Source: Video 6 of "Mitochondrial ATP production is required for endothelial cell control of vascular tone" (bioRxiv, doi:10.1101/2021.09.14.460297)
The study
The authors image the endothelium of intact arteries, opened and pinned flat, mostly rat mesenteric, and use inhibitors to test what mitochondrial ATP production does in endothelial calcium signalling and control of artery tone.

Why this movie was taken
To activate IP3 receptors directly, bypassing IP3 production. Endothelial cells are loaded with the calcium dye Cal-520 (brighter when calcium rises) and caged IP3, which a 355 nm laser releases at four targets (circles). Left half: control; right half: the paired recording after oligomycin (2.4 µM), a mitochondrial ATP synthase inhibitor. Each half has raw fluorescence (grey), a pseudocoloured F/F0 map (purple low, yellow high) and, below, the average F/F0 trace of each region, coloured to match its circle in the raw image and apparently offset vertically. Wide-field, 40x objective. Printed clock 0.1 s to 1 min 56 s; about 0.35 s per movie frame. Scale bars 50 µm (images) and 10 s (traces); the traces' time axis may not match the clock.

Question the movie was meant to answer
How does calcium respond, where and with what size and time course, to local IP3 release, and does the response differ between control and oligomycin?

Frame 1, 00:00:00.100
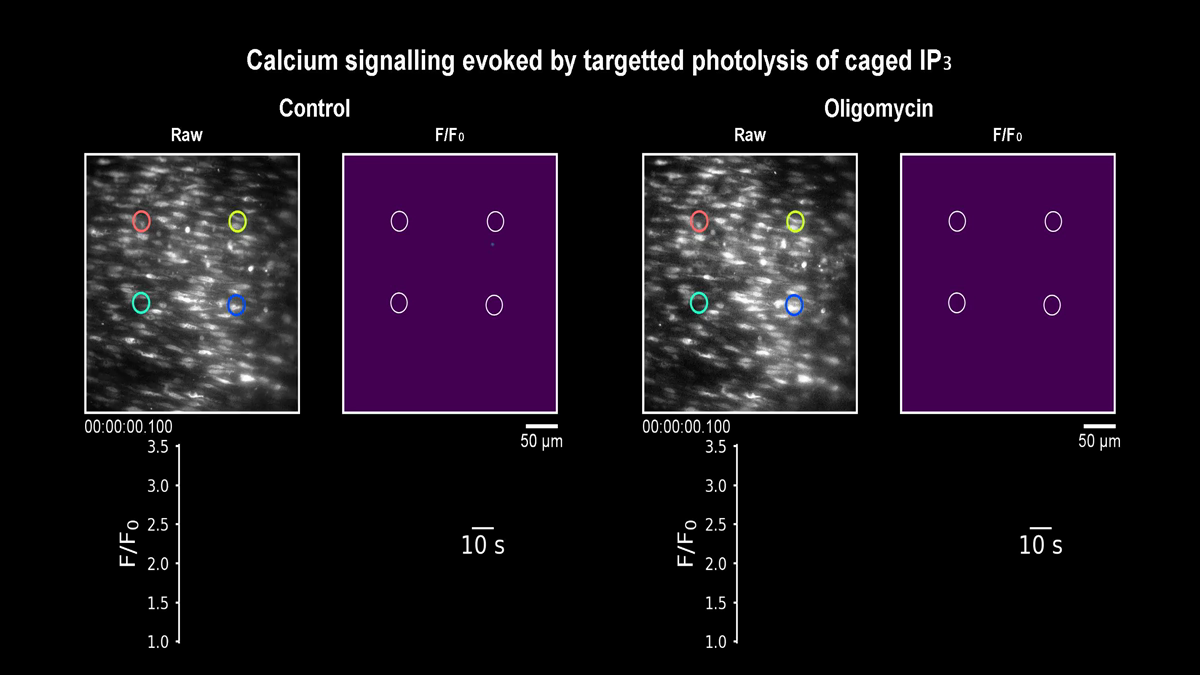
The endothelium, the single cell layer lining the artery, is at rest before any IP3 is released. Its cells lie packed as elongated profiles sharing one orientation, as expected of cells aligned with blood flow. Each keeps cytosolic calcium low by pumping it into the endoplasmic reticulum (ER) and out across the plasma membrane. Normally, agonists such as acetylcholine activate phospholipase C, which makes IP3; IP3 opens receptors on the ER, and the released calcium drives signals that relax the underlying muscle.

Here, light will uncage IP3 at four sites, each covering roughly one to a few cells, so the receptors are tested there without receptor activation or phospholipase C. If oligomycin still weakens the response, the need for mitochondrial ATP synthase probably lies at or after IP3 receptor activation, including ER store filling; if not, it probably lies upstream, in IP3 production.

F/F0 is uniformly at baseline in both recordings, apart from one speck near a control target that could be noise or a tiny spontaneous event. Cells differ in raw brightness, which mixes dye loading with resting calcium. The same cell pattern recurs after oligomycin, so the layer remains intact and each site serves as its own control. Resting cells look brighter there, by about a third to a half at the two right-hand targets but hardly at all at the lower-left one. That could be residual calcium, dye or illumination, and F/F0, which divides by this resting level, cannot tell which; a brighter baseline would also make any rise look smaller.

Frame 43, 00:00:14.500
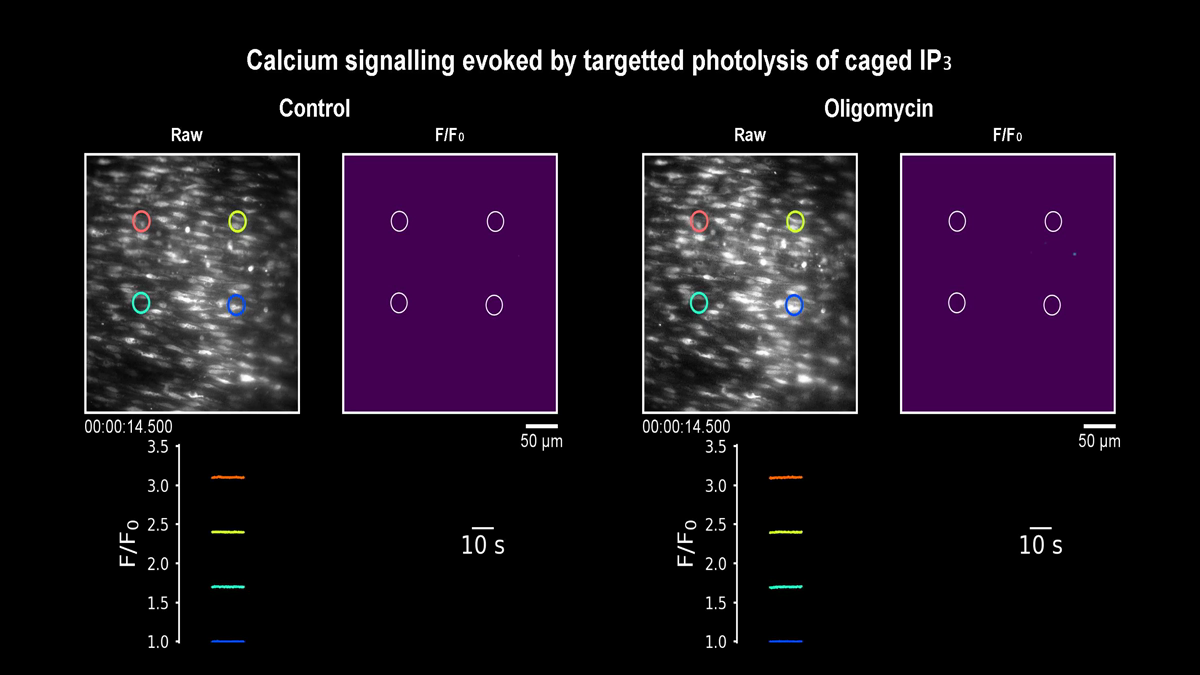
The endothelium stays at rest in both recordings, with no sign yet of IP3 release. Over about 14 s all four regions hold flat F/F0 traces, spaced by a display offset of about 0.7, so calcium leak into the cytosol is balanced by pumping into the ER and out of the cell. The caged IP3 is evidently not activating receptors detectably before the laser fires.

The balance also holds after oligomycin: calcium does not drift upward as it would if the pumps were failing over these seconds. Glycolysis probably supplies enough ATP for this resting work, since endothelial cells are known to rely on it heavily. A steady baseline cannot show, however, how full the ER stores are or whether resting calcium had already shifted before recording.

The earlier control speck did not persist or spread, and isolated specks now appear outside the targets, so noise is the likelier reading.

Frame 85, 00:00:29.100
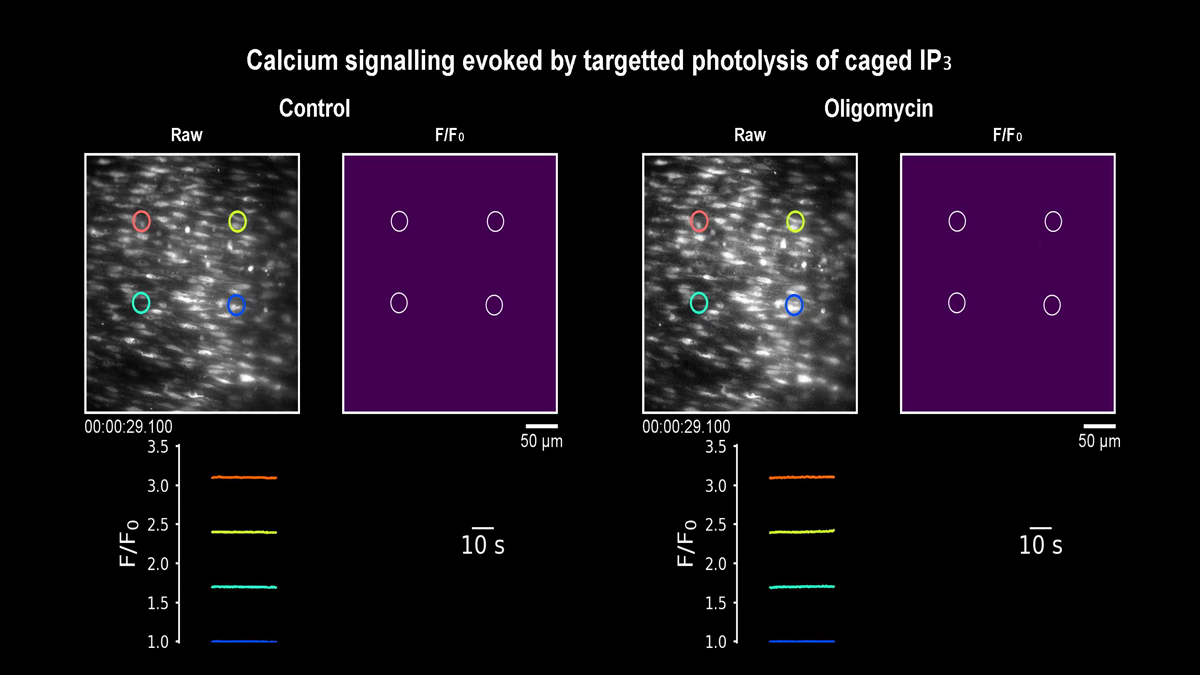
The endothelium is still at rest in both recordings, and no IP3-evoked calcium release is visible by 29 s. All four regions hold their baselines, and the F/F0 maps show no rise inside the targets or in neighbouring cells, so leak into the cytosol and calcium removal remain matched across the layer.

The oligomycin recording extends the earlier point: with ATP synthase blocked, the cells still keep calcium nearly steady for about half a minute. The trace from one oligomycin target, the upper of the two in the brighter band of cells, edges up by perhaps 0.02 at the end. That is too small to call release, and slow drift, slight tissue movement or a minor calcium shift could each explain it.

This long quiet period gives each site a stable reference, so an abrupt rise confined to the targets could be attributed to uncaging rather than to spontaneous activity.

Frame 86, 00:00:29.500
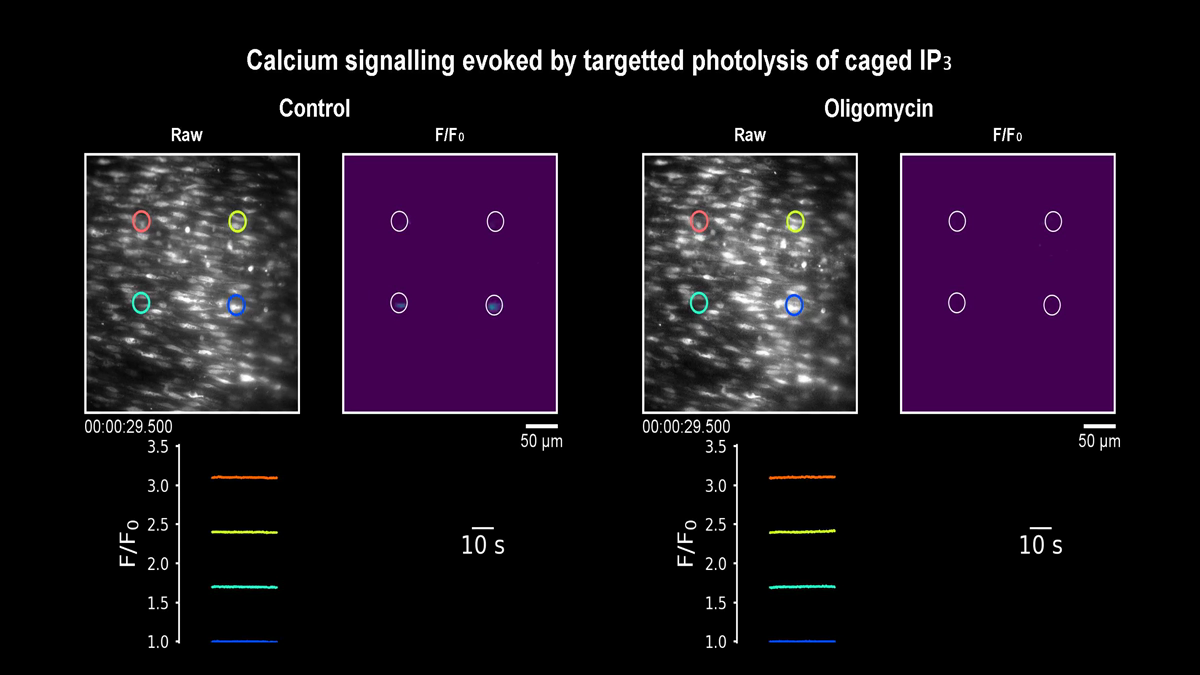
Endothelial cells at all four control targets have begun releasing calcium, most likely because the laser has just freed IP3 there. Between 29.1 and 29.5 s, F/F0 rises in a small patch inside each of the two lower circles, and raw fluorescence has already stepped up inside the two upper ones, while untargeted cells stay near baseline. IP3 receptors are known to open within milliseconds to tens of milliseconds of binding IP3, letting ER calcium into the cytosol, so this onset within one frame interval fits direct receptor activation. The left patch fills only part of its circle and is elongated along the cell axis, suggesting that release starts in part of a cell. The region averages have not visibly moved.

After oligomycin the F/F0 map is still blank, yet raw fluorescence also lifts slightly at both upper targets and the lower-left one, by roughly a third to a half of the control step; the lower-right target has not moved. Release therefore seems to start on time there but more weakly. One frame cannot exclude a brief laser flash; persistence and spread would.

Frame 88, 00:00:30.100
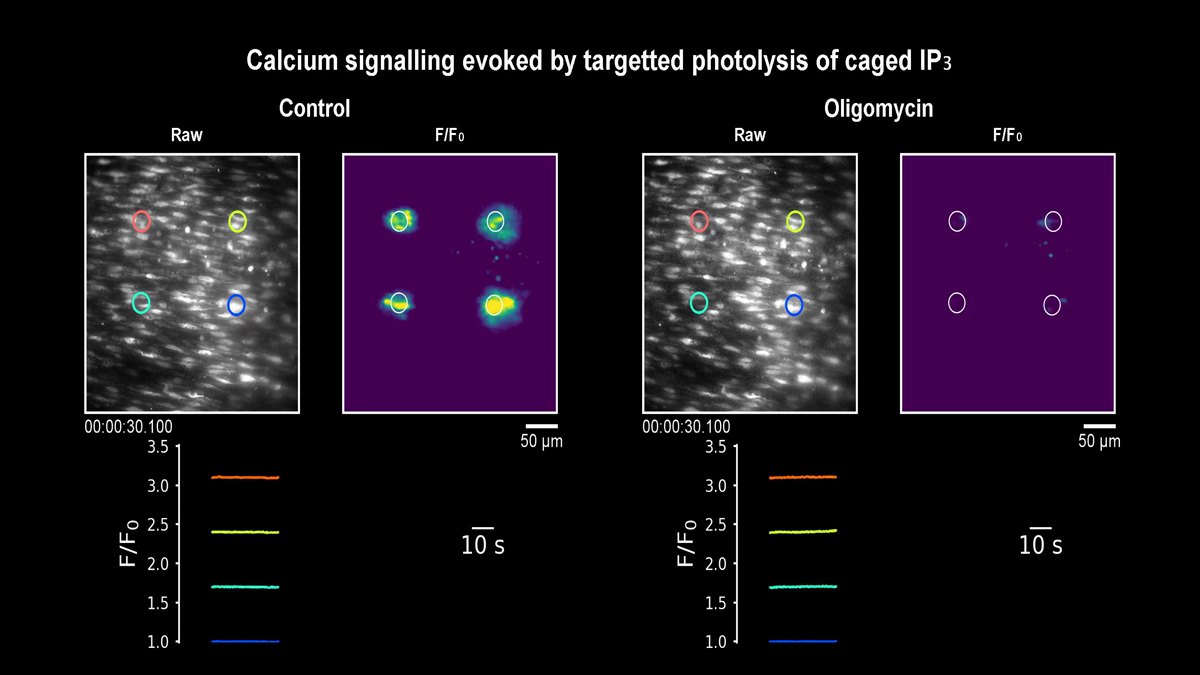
Endothelial cells at all four control targets are now releasing calcium strongly, whereas those treated with oligomycin respond at the same moment but weakly. By about 30.0 s the control F/F0 signal has spread beyond every circle, reaching roughly 60 µm across at the two right-hand sites, and the area there grows by a further third by 30.1 s. The spread and the bright cores drawn out along the cell axis fit ER release filling cells better than a laser flash. Neighbouring cells may be joining too: in rat mesenteric arteries, uncaged IP3 starts a wave that needs phospholipase C to make new IP3 in neighbours, and blocking gap junctions did not stop it (PMC12243451). Wide-field blur also enlarges the patches.

With oligomycin, raw fluorescence is up at all four sites, by about a quarter of control at three and much less at the lower right; on the F/F0 map only faint patches show, chiefly beside the two right-hand targets. Small specks between those targets brighten in both recordings without any shift of the cell pattern, so small local calcium rises fit better than tissue movement. A weak but punctual response despite uncaging points to IP3 receptors or ER stores, though weaker uncaging remains possible. The traces are still flat even where the control map is brightest, so they probably lag the images and cannot yet give response size.

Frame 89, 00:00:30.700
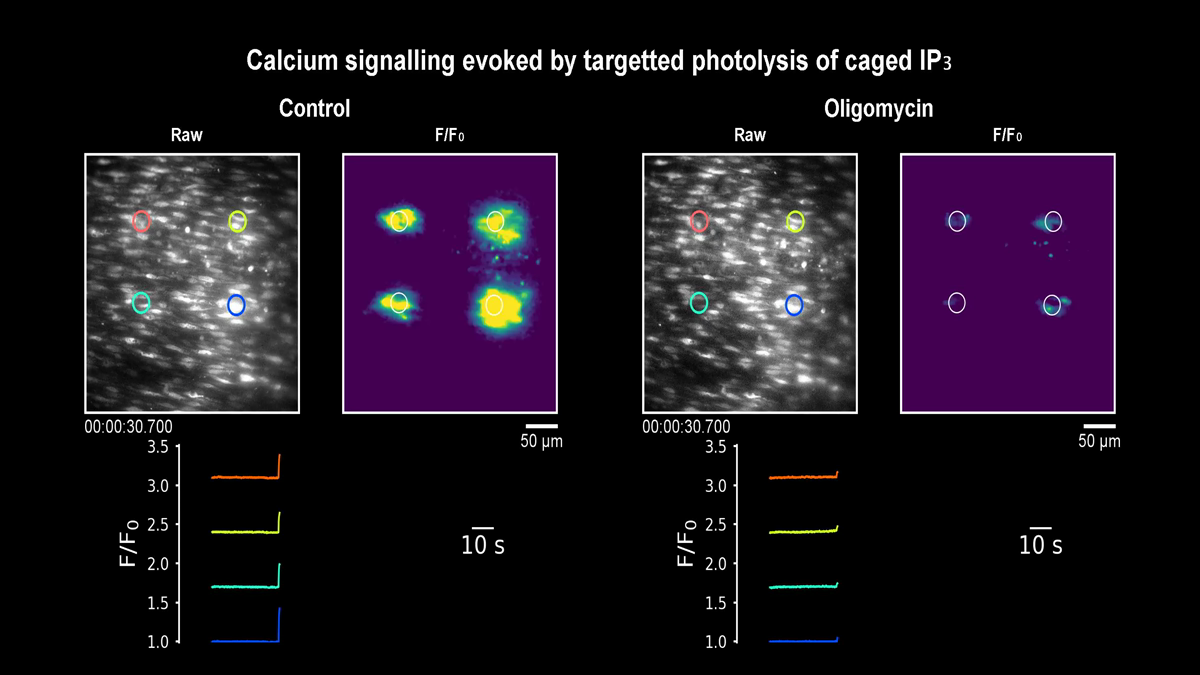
Calcium release is still building in the control endothelium, and the oligomycin-treated cells are releasing weakly at all four sites, now visibly on the F/F0 map. The traces have caught up: within about 0.6 s, control regions rise by roughly 0.24 to 0.42 F/F0, against only 0.04 to 0.07 after oligomycin.

Control signal reaches about 100 µm across at the two right-hand sites, well beyond the roughly 27 µm targets. Neighbouring cells making their own IP3 and releasing calcium regeneratively could drive this, though out-of-focus light enlarges the patches. The left-hand patches remain smaller and elongated along the cells, perhaps because they received less caged IP3.

Since oligomycin cells respond at nearly the same time, receptors probably still open but pass less calcium. Less ATP to sensitise IP3 receptors would fit, because ATP is known to potentiate their opening (PMC8930994). Emptier ER stores would fit too, but in rat arteries oligomycin alone left the ionomycin-releasable store unchanged (PMC6341391). Weaker second uncaging also remains possible, and neither response has clearly peaked.

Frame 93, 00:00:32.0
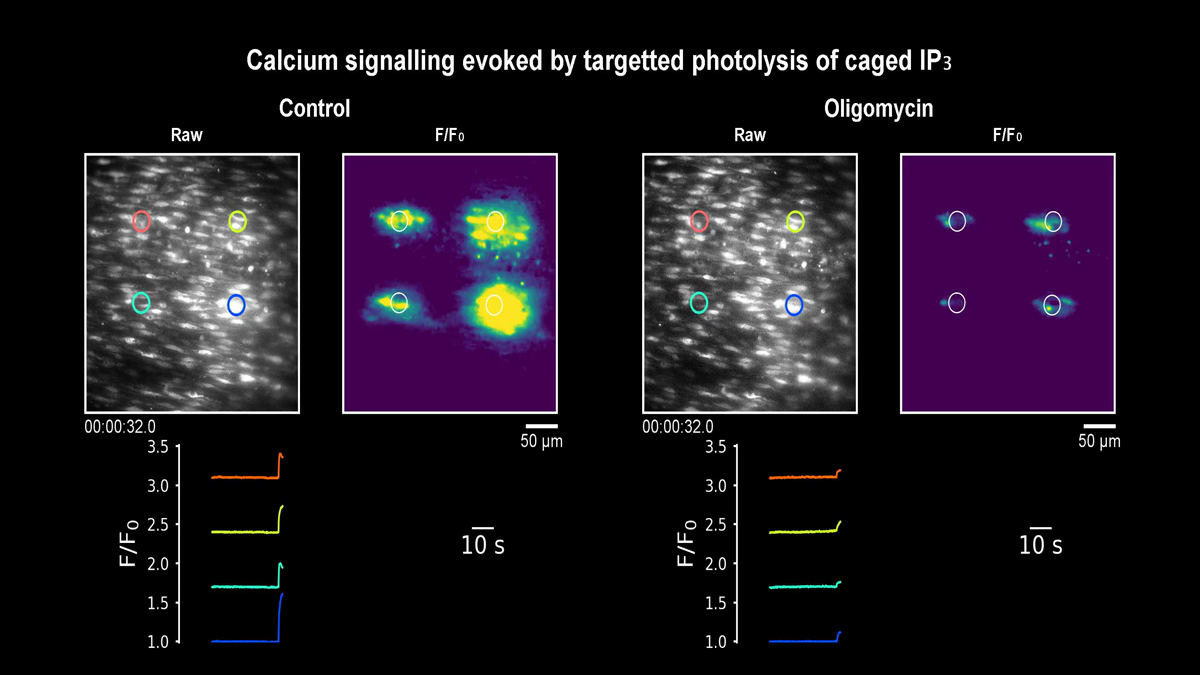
Control endothelial cells are splitting into two phases: at the left-hand sites calcium has peaked (about 0.3 F/F0 above baseline) and begun to fall, while at the right-hand sites it still climbs, to about 0.33 and 0.6. Falling averages mean removal by pumps now exceeds release, probably as IP3 disperses, receptors close and stores empty. The larger right-hand responses may reflect more freed IP3.

Signal keeps spreading even around the left targets as their averages fall. At the upper right it resolves into streaks along the cell axis, and from the lower left a faint tail reaches toward its neighbour. This suggests recruitment of individual cells, perhaps by new IP3 production in each, rather than blur alone.

Oligomycin-treated cells also still build calcium, but only to about 0.06–0.13, roughly a fifth to two-fifths of control, and their patches stay small. Slower onset alone is a weaker explanation now, since the left-hand controls have already peaked; less sensitive receptors, weaker uncaging or, less likely, emptier stores all remain possible.

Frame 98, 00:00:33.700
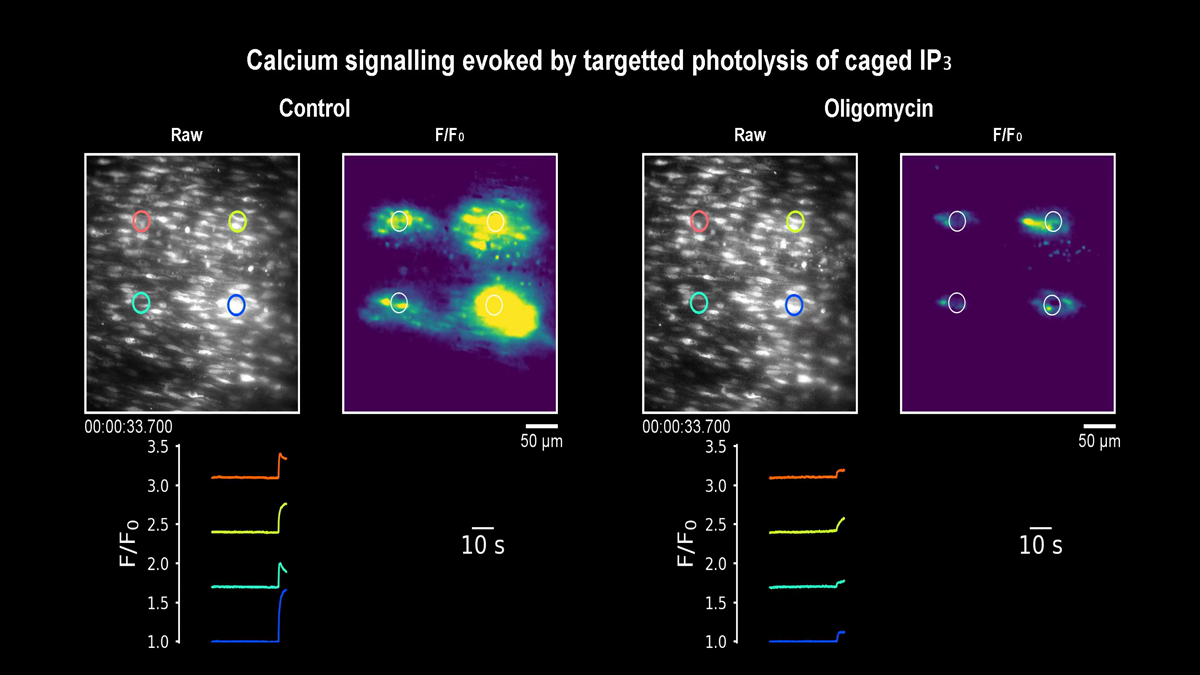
Calcium signalling in the control endothelium is shifting outward, from the targeted cells into the cells around them. At the left-hand targets, removal still outpaces release: the averages have slipped to about 0.24 and 0.20 above baseline. Yet the faint tail between the two lower sites has filled into a streaky band joining them. Signal growing there while the lower-left source fades strengthens the case for real calcium rises in intervening cells over blur. The spread follows the cell axis more than it crosses it, as expected if each recruited cell fills along its length before passing the signal to the next. At the right-hand targets the rise is slowing, near 0.37 and 0.65, as release and removal approach balance.

With oligomycin, signal stays close to each target and no band forms. Three sites are nearly level, but the upper-right one still climbs, to about 0.17, with its bright streak lying along the cell axis beside the target. That is roughly half of control, above my earlier range, so inhibition is partial and varies between sites. Neighbours also need working IP3 receptors to join, so oligomycin may block recruitment as well as weaken the first release.

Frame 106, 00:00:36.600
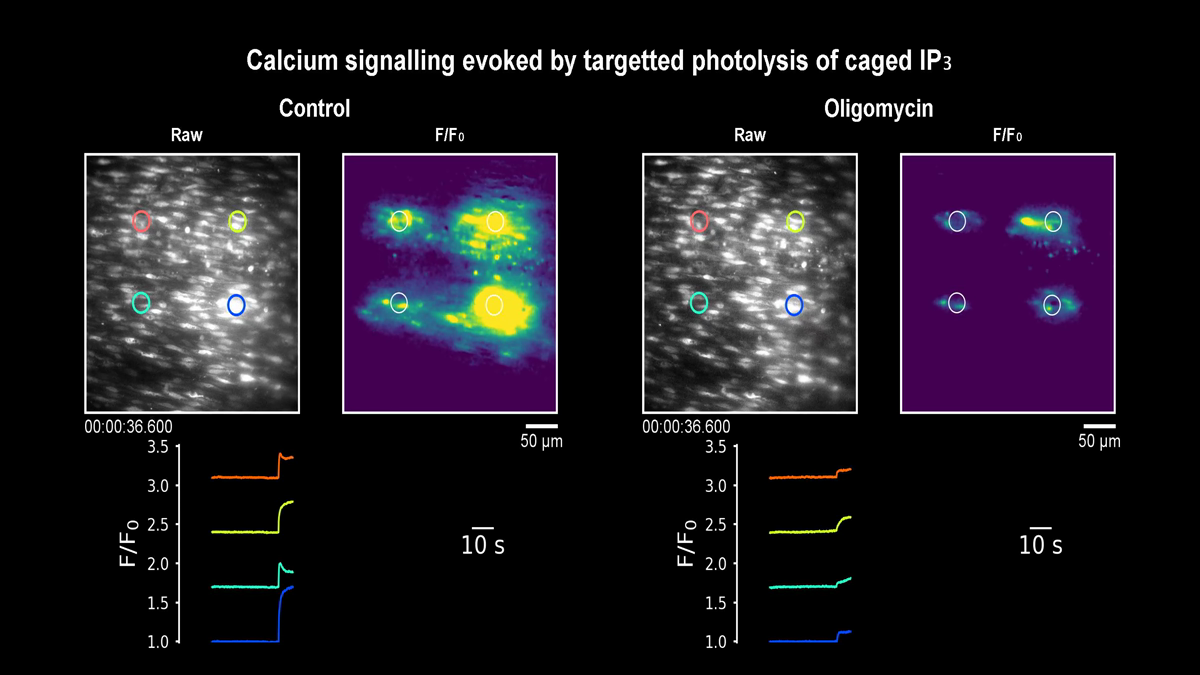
Control endothelial cells pause in their decline after the release burst, while cells further out join one by one. The left-hand averages have stopped falling, holding near 0.25 and 0.19 above baseline, so calcium supply for the moment matches removal. Lingering IP3 or calcium entry triggered by store depletion could account for this shoulder. The right-hand averages creep up to about 0.39 and 0.70, although the lower-right patch's saturated core shrinks on its outer side, so some cells there are already recovering.

At about 34.8 s, a cell beyond the lower-left target brightens abruptly, then fades within roughly 2 s. Other bright spots appear in the lower band and between the right-hand targets, whose signals now meet across the cell axis. Such separate, late onsets favour regenerative release in individual cells over blur.

With oligomycin, signal stays local, but at the upper-right site a faint fringe has doubled the active area since 33.7 s, as its average levels near 0.19. The lower-left average creeps to about 0.1, half its control plateau but only a third of its control peak, so the fast initial release appears most impaired there.

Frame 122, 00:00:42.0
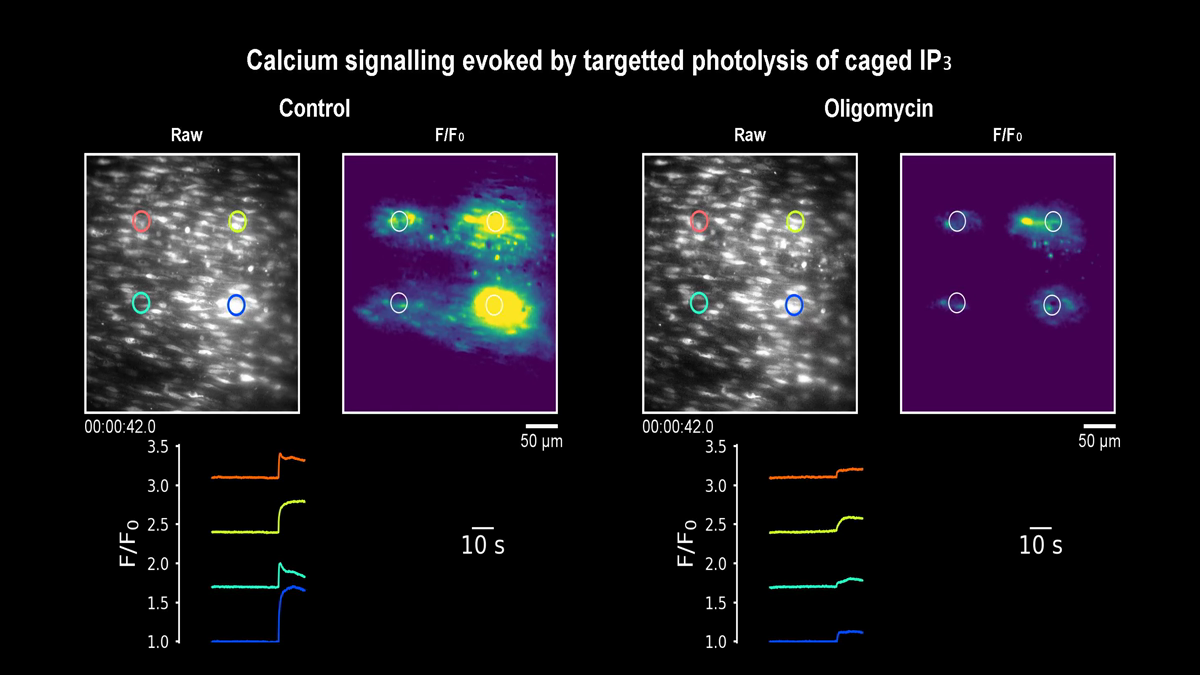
Control endothelial cells are moving from release into slow recovery. The left-hand averages fall again after their brief shoulder, to about 0.21 and 0.13 above baseline. The lower-right site peaks near 0.7 and slips to about 0.65, while the upper-right holds near 0.39. Pumping into the ER and out of the cell probably now exceeds release as IP3 is diluted and broken down.

The signal has stopped advancing. Bright spots in the lower band and at the lower-left target fade, and the right-hand saturated areas contract toward their targets. Recruited cells thus recover before the targeted cores, where more IP3 probably remains.

With oligomycin, the lower-left average peaks near 0.11, several seconds later than its control, and begins to decline; the others hold near 0.10, 0.18 and 0.12. No late spread appears, so slow onset alone cannot explain the weak response. The lower-left decline suggests calcium removal still works there, but these small, late peaks cannot yet show whether it is slower.

